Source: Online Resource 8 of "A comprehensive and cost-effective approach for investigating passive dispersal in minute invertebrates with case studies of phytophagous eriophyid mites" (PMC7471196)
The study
The authors build low-cost tunnels and a statistical method to measure how tiny plant-feeding mites (under 300 µm long) leave a plant, travel and settle, carried by wind or by a moving object. The mites are the wheat curl mite (Aceria tosichella) and the cereal rust mite (Abacarus hystrix).

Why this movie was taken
It documents mites exposed to wind in the 'departure' tunnel, a transparent tube with a fan, viewed through a hole by a stereomicroscope with a camera. The film opens with a title card, then shows pale, elongated mites on a green leaf in ordinary colour, without fluorescent markers. The text points to wheat curl mites; the leaf species (wheat or smooth brome) is not stated for this file. In the paper's tests, leaf fragments lay on agar and wind blew for 5 min at 3.7 m/s; whether this clip used those settings is not stated. No clock or scale is visible in the frames supplied.

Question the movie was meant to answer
What do individual mites do on the leaf when exposed to wind, and do any leave it?

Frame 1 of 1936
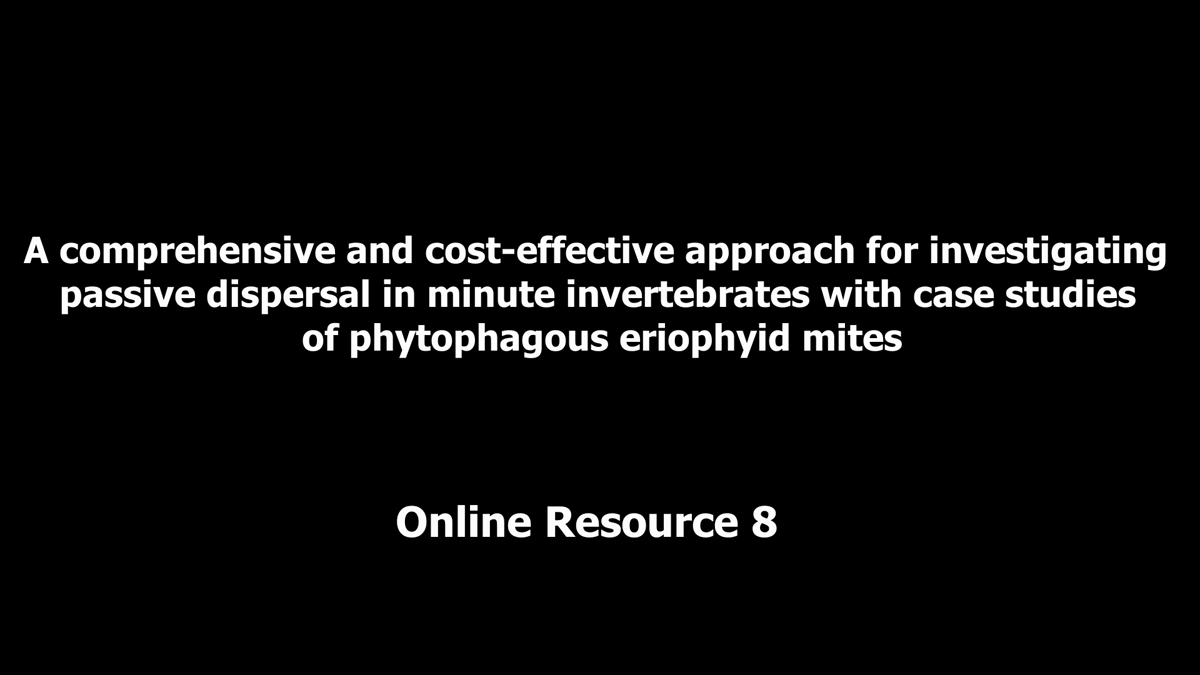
The system is a plant-feeding mite on a grass leaf, where grip, behaviour and moving air together decide whether the animal stays or leaves. Wheat curl mites, the likely subjects here, are wingless, worm-like eriophyids under 300 µm long. From other work, they walk on only two pairs of legs, each ending in a feather-like claw, and a sucker-like lobe at the rear of the ringed body helps them hold on. They pierce epidermal cells with fine stylets, and leaf grooves, veins and hairs give them shelter. Walking cannot take them far between plants, so they rely on wind, which carries them without any control over where they land, and many probably never reach a host.

Departure may still be partly the mite's choice. Close to the leaf, air is slowed by friction, so a flattened, clinging mite should feel little drag, whereas one that rears up on its tail, as eriophyids are known to do, exposes its body to faster flow. The experiment asks whether mites in the fan's airstream cling, walk, raise themselves or detach.

This opening frame is only the title card: no mite or leaf is visible, so the animals' starting posture, activity and number remain unknown.

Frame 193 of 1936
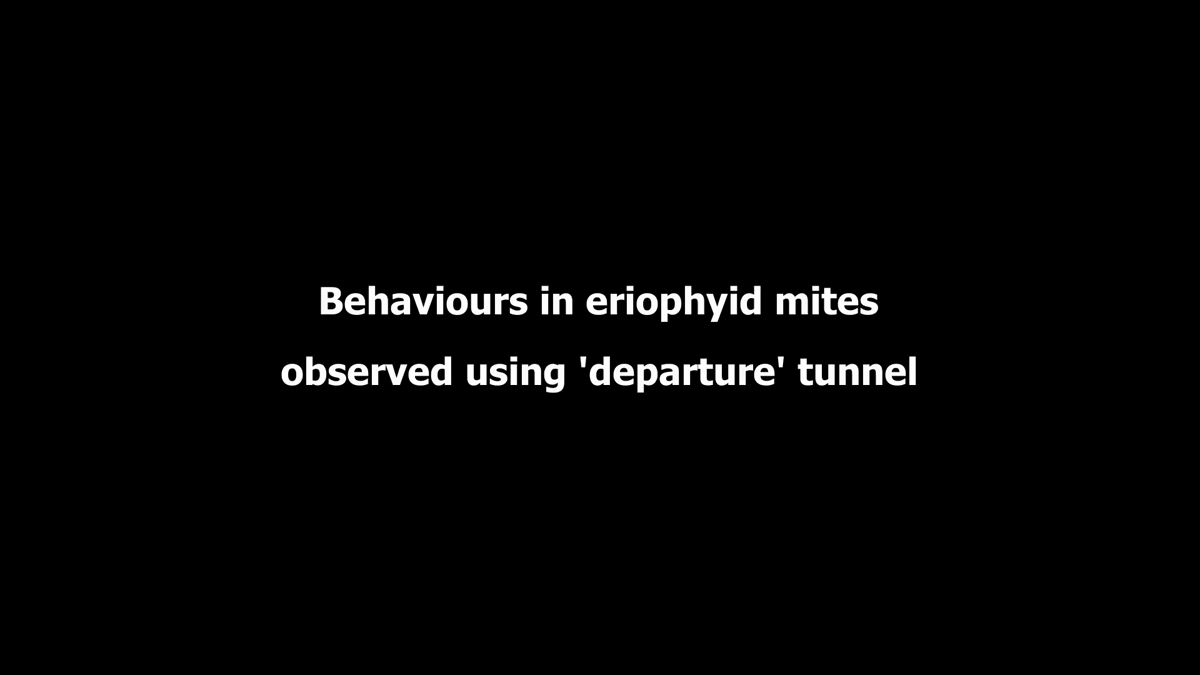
The mites are still out of view: this is a second title card, so nothing can yet be said about how they respond to wind. It does narrow the question, announcing "behaviours" of eriophyid mites in the 'departure' tunnel, so the footage to come concerns the first step of dispersal, leaving the leaf, rather than transport or landing. The plural suggests that mites do more than get blown off, though which behaviours is not stated.

The card names only eriophyids, so the identification as wheat curl mite still rests on the accompanying text. When the animals appear, the useful test is order: a mite that changes posture or walks to an exposed spot before it is lost would point to active preparation, whereas a flat, stationary mite torn away would point to drag simply overcoming its grip.

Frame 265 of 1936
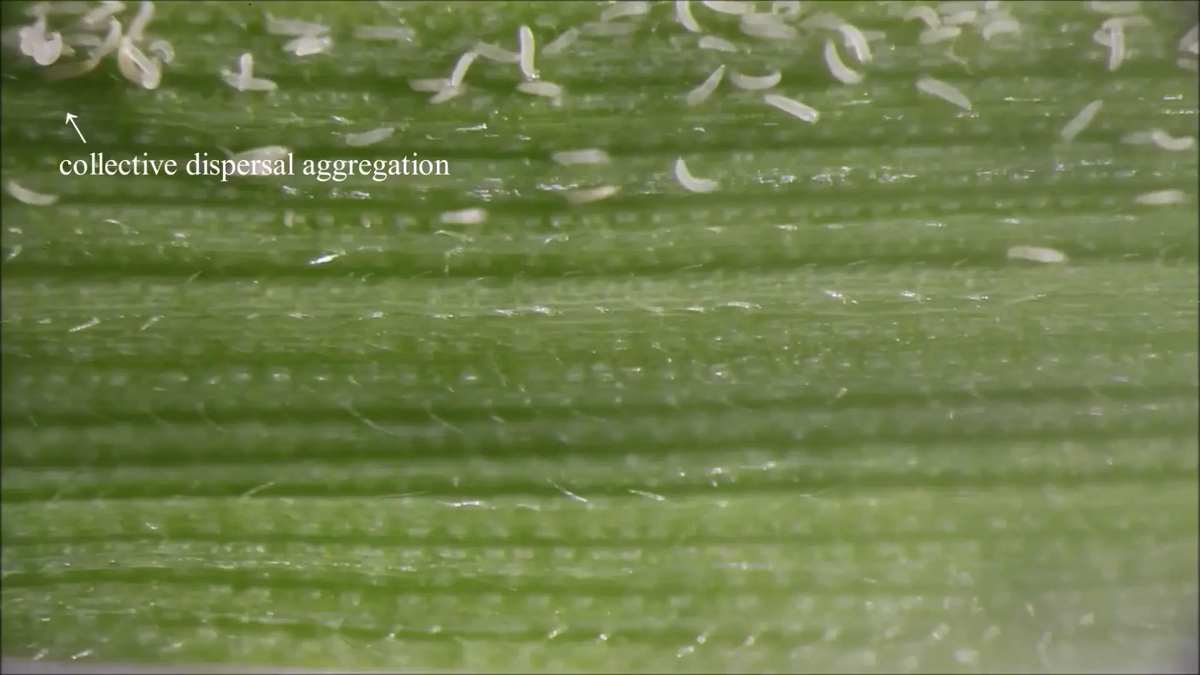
The mites are crowded along one side of a parallel-veined, hairy grass leaf, and some have piled onto each other, leaving most of the blade empty. The film labels one clump a "collective dispersal aggregation": several pale bodies overlap and curl together there. Elsewhere, many mites lie along the leaf's grooves, probably sheltered in slow air, while others are bent, cross a neighbour or seem to lift part of the body.

In other work, crowded eriophyids climb on one another and form clumps or chains, gripping with the tail lobe. Such a clump would stand higher in the airflow and could carry several founders away together, but a mite held mainly by its neighbours may also have a weaker hold on the leaf.

"Dispersal" is the authors' reading. Crowding at a good feeding site, or where mites were placed, could produce the same pattern. This first view of the animals cannot show whether the clump formed before the wind or in response to it, and no departure is visible yet.

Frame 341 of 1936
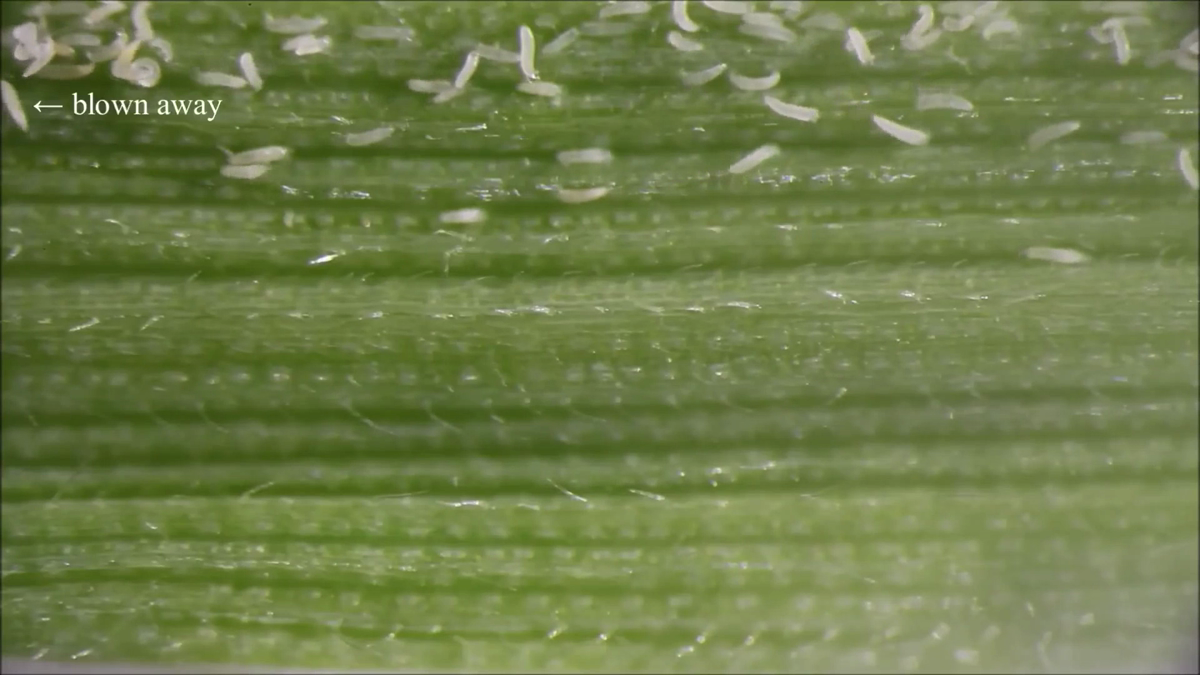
The mites are mainly walking and re-gripping over this interval, not being torn off. One mite leaves the crowd and crosses several grooves onto emptier blade, a second turns and moves to a new position, and a crossed pair near the clump separates. These gradual, differently directed paths fit leg-driven walking rather than a shared push from air. Others stay put along the grooves, perhaps feeding or sheltering. The clump keeps its place while its members bend and shift, so it is a loose group of active animals.

The label "blown away" marks a mite at the edge of view, beside the clump. An animal farther down the leaf had just turned and gone out of view there, so this may be the same one returning, though its path is hidden. It is still visible, so the label probably anticipates its loss. If so, this mite was moving before detachment, and walking, which requires repeatedly releasing the feet, could weaken its hold. Wind strength at this moment is unknown.

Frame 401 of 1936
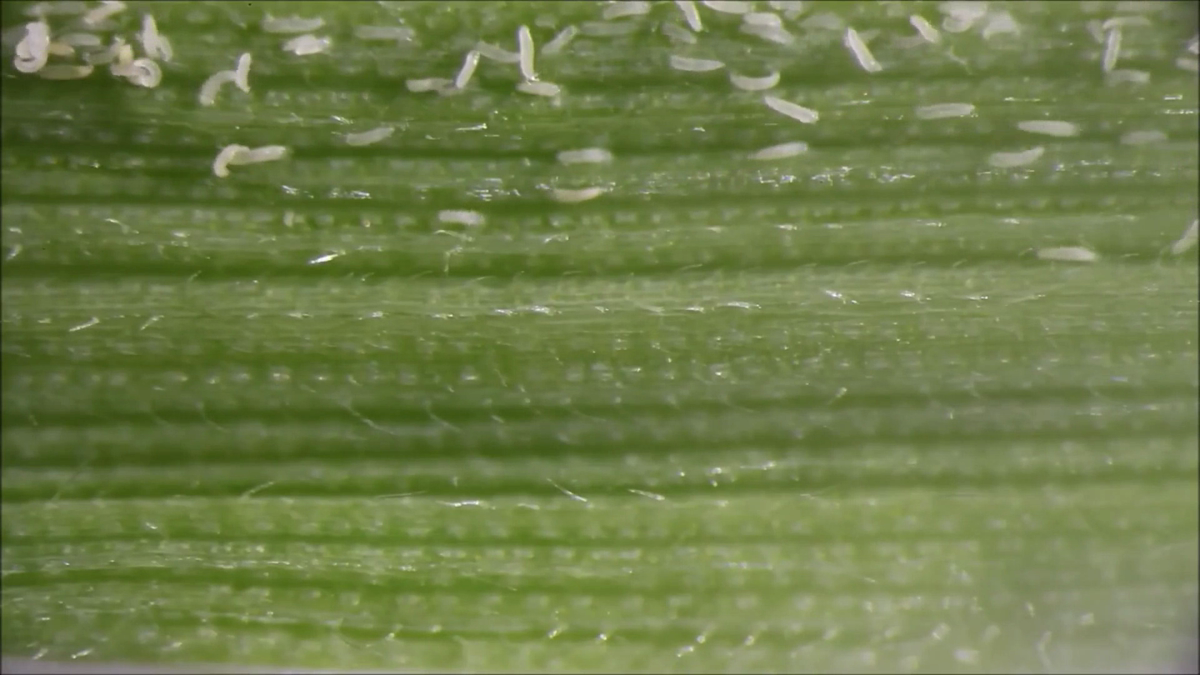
One mite probably lost its grip here, while the rest of the colony held on. The animal labelled "blown away" vanishes from beside the clump early in the interval, with no slow turn or departure seen, supporting the earlier guess that the label anticipated its loss. It sat at the edge of view and its flight is not visible, so a short walk out of sight cannot be excluded.

The loss is selective: nearby clump members keep bending and curling over one another in place, perhaps because they are better anchored or sheltered. Elsewhere, one mite walks steadily along a groove past a stationary neighbour, another pivots and heads the opposite way, and a third crosses the grooves, so legs rather than airflow set their paths.

Near the clump, two mites arch into hooks, each touching a neighbour. This may lift part of the body into faster air, but searching, contact or re-gripping could look the same, and neither has detached.

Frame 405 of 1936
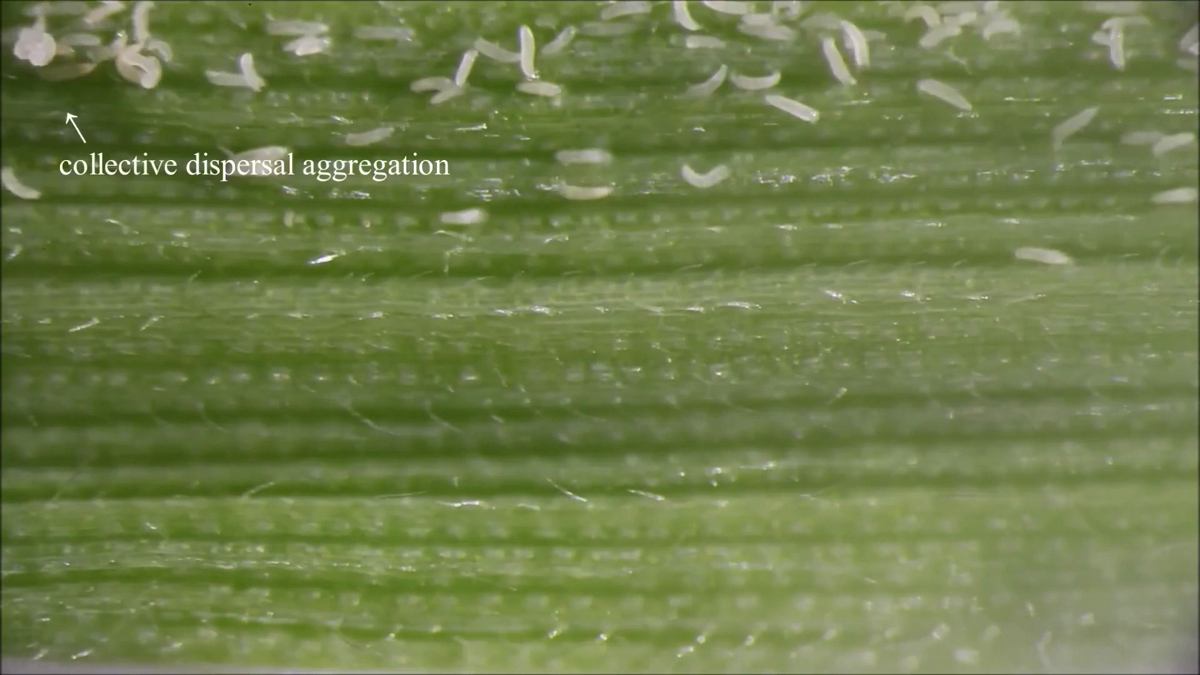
The colony has not rearranged itself here: the film has jumped back in time. Within four frames nearly every mite changes place and posture at once, and the new arrangement is the one already seen at about frame 281. The crossed pair near the clump is joined again, the two hooked mites are as they were before they bent, and a curved mite lies once more at the edge of view. Walking mites move far too little in four frames to do this, so the missing animals are not wind losses.

The "collective dispersal aggregation" label returns with the older scene. It shows again that the clump was already a tight knot of overlapping bodies before the labelled mite was lost, so the knot is not a response to that loss. No group has left the leaf.

Several mites lie in the same grooves on both sides of the jump, including two side by side. They had hardly moved while walkers crossed the blade, which suggests that feeding or resting animals are less exposed than wanderers.

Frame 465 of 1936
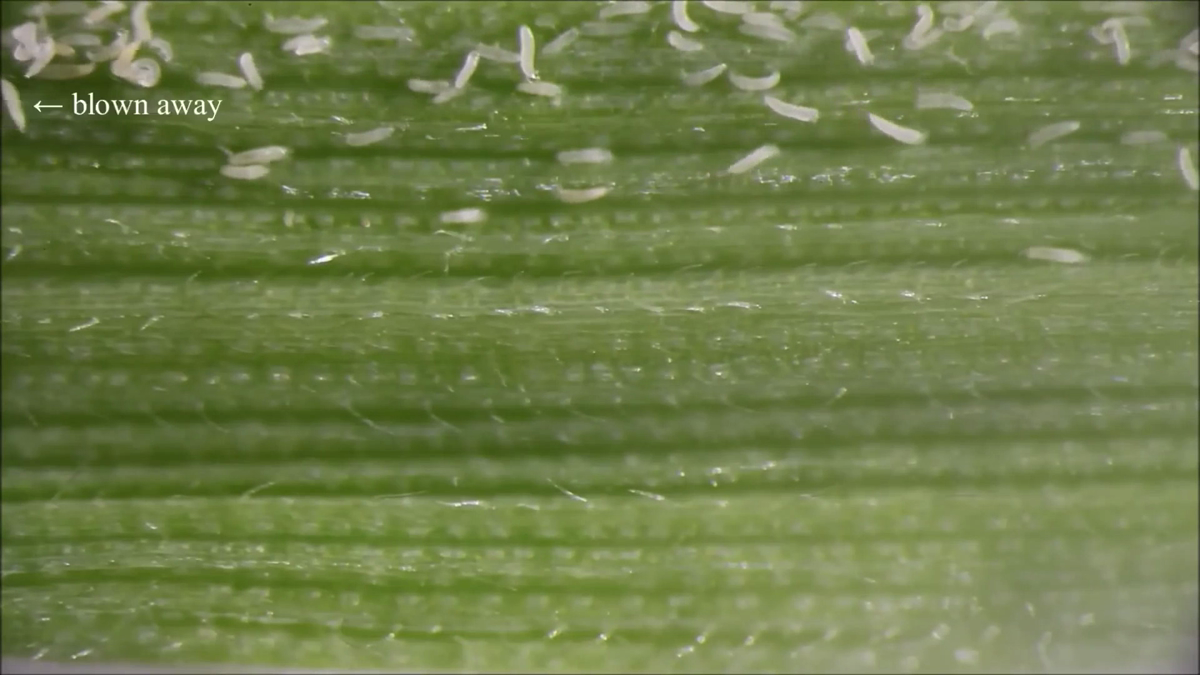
This is the departure sequence described at frame 341 shown a second time, not a second departure. The same events recur in the same order: a mite walks out of the crowd across the grooves, a bent one straightens and moves off, the crossed pair near the clump separates, and an animal at the edge turns out of view before a mite appears closer to the clump, labelled "blown away". This loss must be counted only once, and the replay adds no independent evidence.

Seen again, the labelled mite enters over several frames, lying across the grooves, and so is probably walking while still attached. Crossing ridges may expose it to faster air than its neighbours, including a side-by-side pair that stays put along a groove. It has not yet detached here.

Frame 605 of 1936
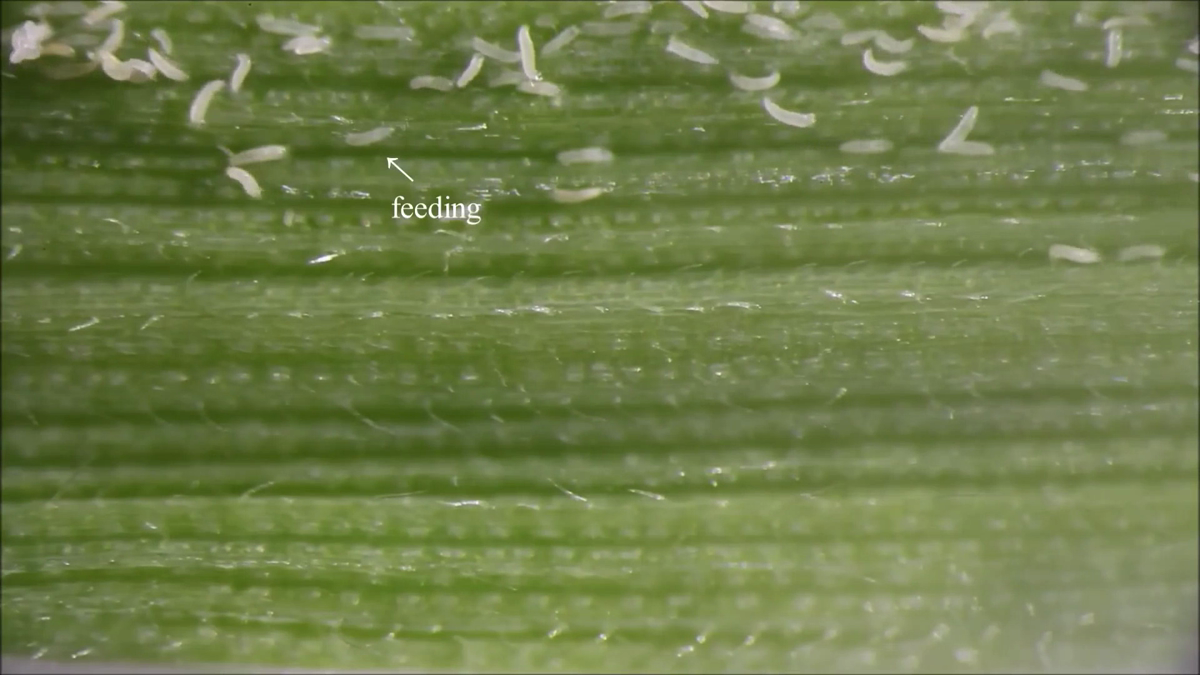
The colony now shows two contrasting states under the fan: settled mites and walkers, with no clear new loss. The replay passes the earlier departure, and the labelled edge mite again vanishes quickly. The film then names "feeding" a mite that has stayed almost motionless, flat along a groove. This fits stylets piercing epidermal cells, but the mouthparts are not resolved and resting would look the same. Its low posture probably keeps it in slow air, favouring continued feeding.

Others walk in opposing directions along the same stretch of blade. One passes a stationary neighbour and nears the edge of view, while another heads the opposite way and ends touching a mite angled across the groove, forming a V. A third crosses several grooves, then turns into one and comes to lie behind a mite already there. Such paths imply sustained foothold and steering, and show that exposure while crossing does not necessarily cause detachment. Near the clump, bodies spread apart and a pair swings open, suggesting temporary contacts rather than a committed departing group.

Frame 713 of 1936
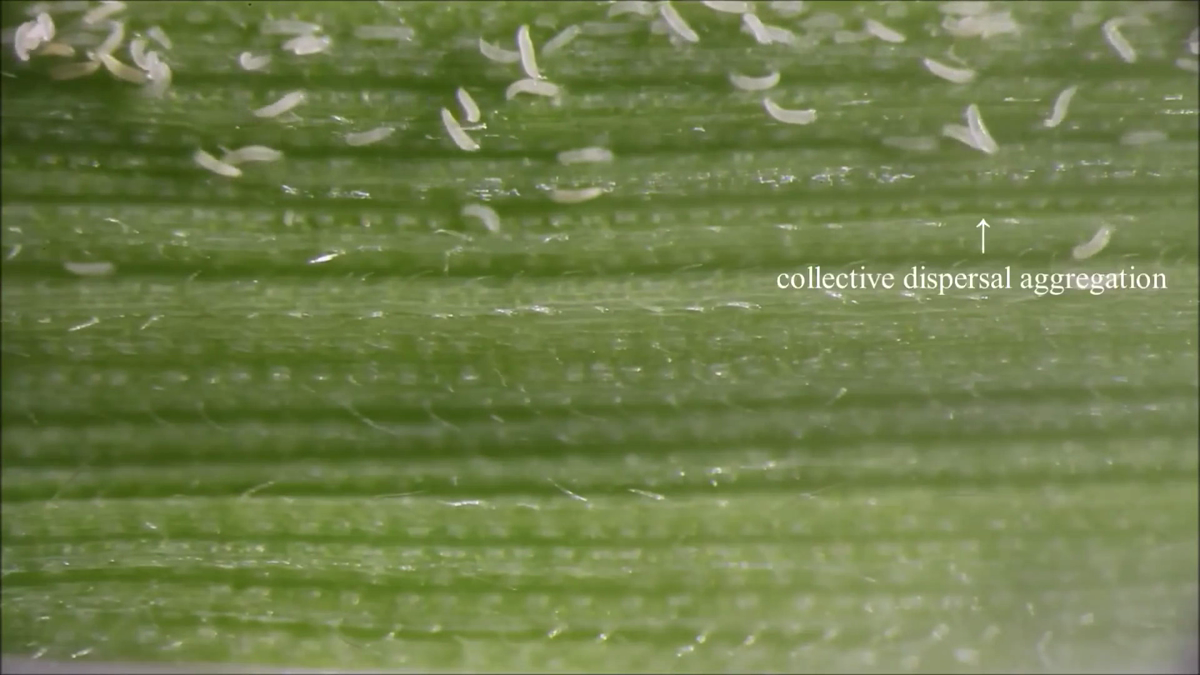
The mites are making brief contacts, turning and walking, with no clear departure. The film now labels the V-shaped pair a "collective dispersal aggregation": one mite swings across its partner and back while they stay together. Such climbing could lift a body into faster air, but two mites in contact do not show a joint launch.

Near the large clump, one mite reaches a stationary neighbour, then curls back toward a groove; another sweeps round in a U and overlaps that neighbour's end. This weakens the idea that hooking prepares for detachment: here it accompanies turning and renewed contact. Nearer the middle of the crowd, two mites swing down to lie side by side, tilted across the grooves. The "feeding" mite stays put throughout, consistent with feeding or rest.

A walker enters along a groove from the edge. Below the "feeding" mite, another that has stayed in one spot since the first view, partly hidden by the caption, creeps about a third of a body length along its groove and then bends. It is a settled animal beginning to move, not one brought by the wind.

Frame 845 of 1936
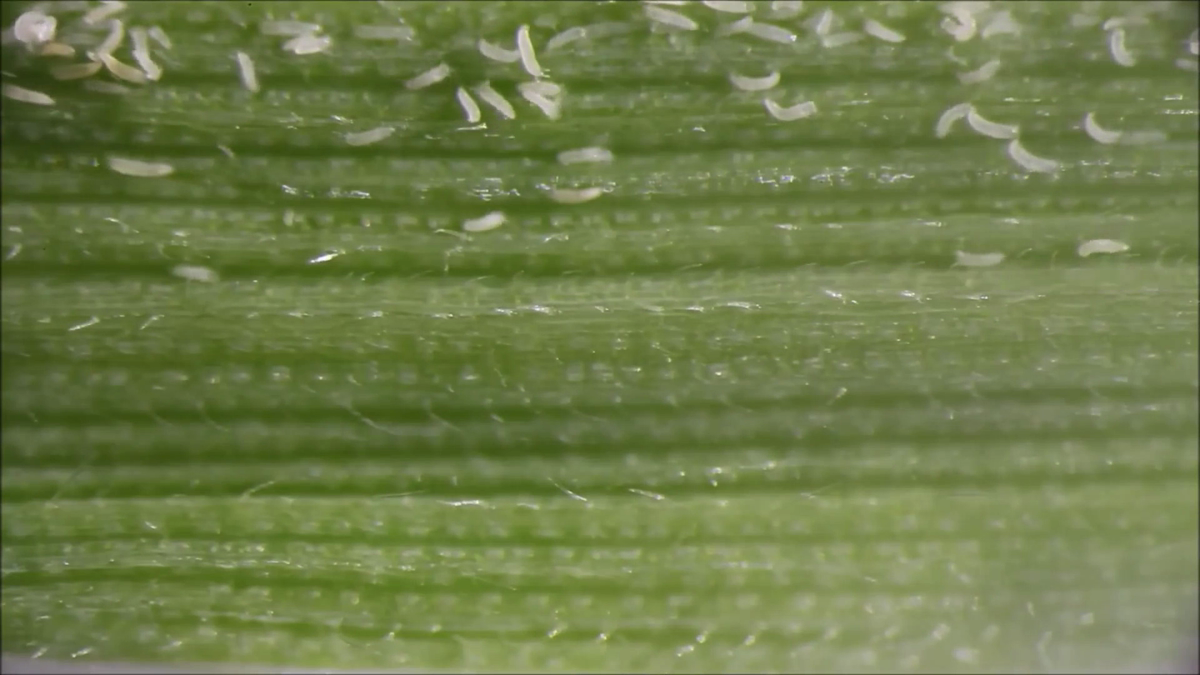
The mites in the labelled pair turn their V into an end-to-end chain, without leaving the leaf. One swings outward while staying in contact with its partner; the two straighten across the grooves, bend again, and by the end three bodies lie nearly tip to tip, the third probably a neighbour from the adjacent groove. This lasting link supports the "collective" label more than the brief contact at frame 713 did. Eriophyid chains are known from other work, probably with tail lobes gripping, but attachment is not resolved here, and mites following or pushing past each other remain possible.

Elsewhere mites break contact. A touching pair separates: one walks toward the large clump, while the other curls, turns and follows a groove toward the edge. Two more creep along grooves in opposite directions, so walking is still self-steered. The mite below the "feeding" one pivots back into line with its groove and stays, showing it has firm footing. No departure is evident.

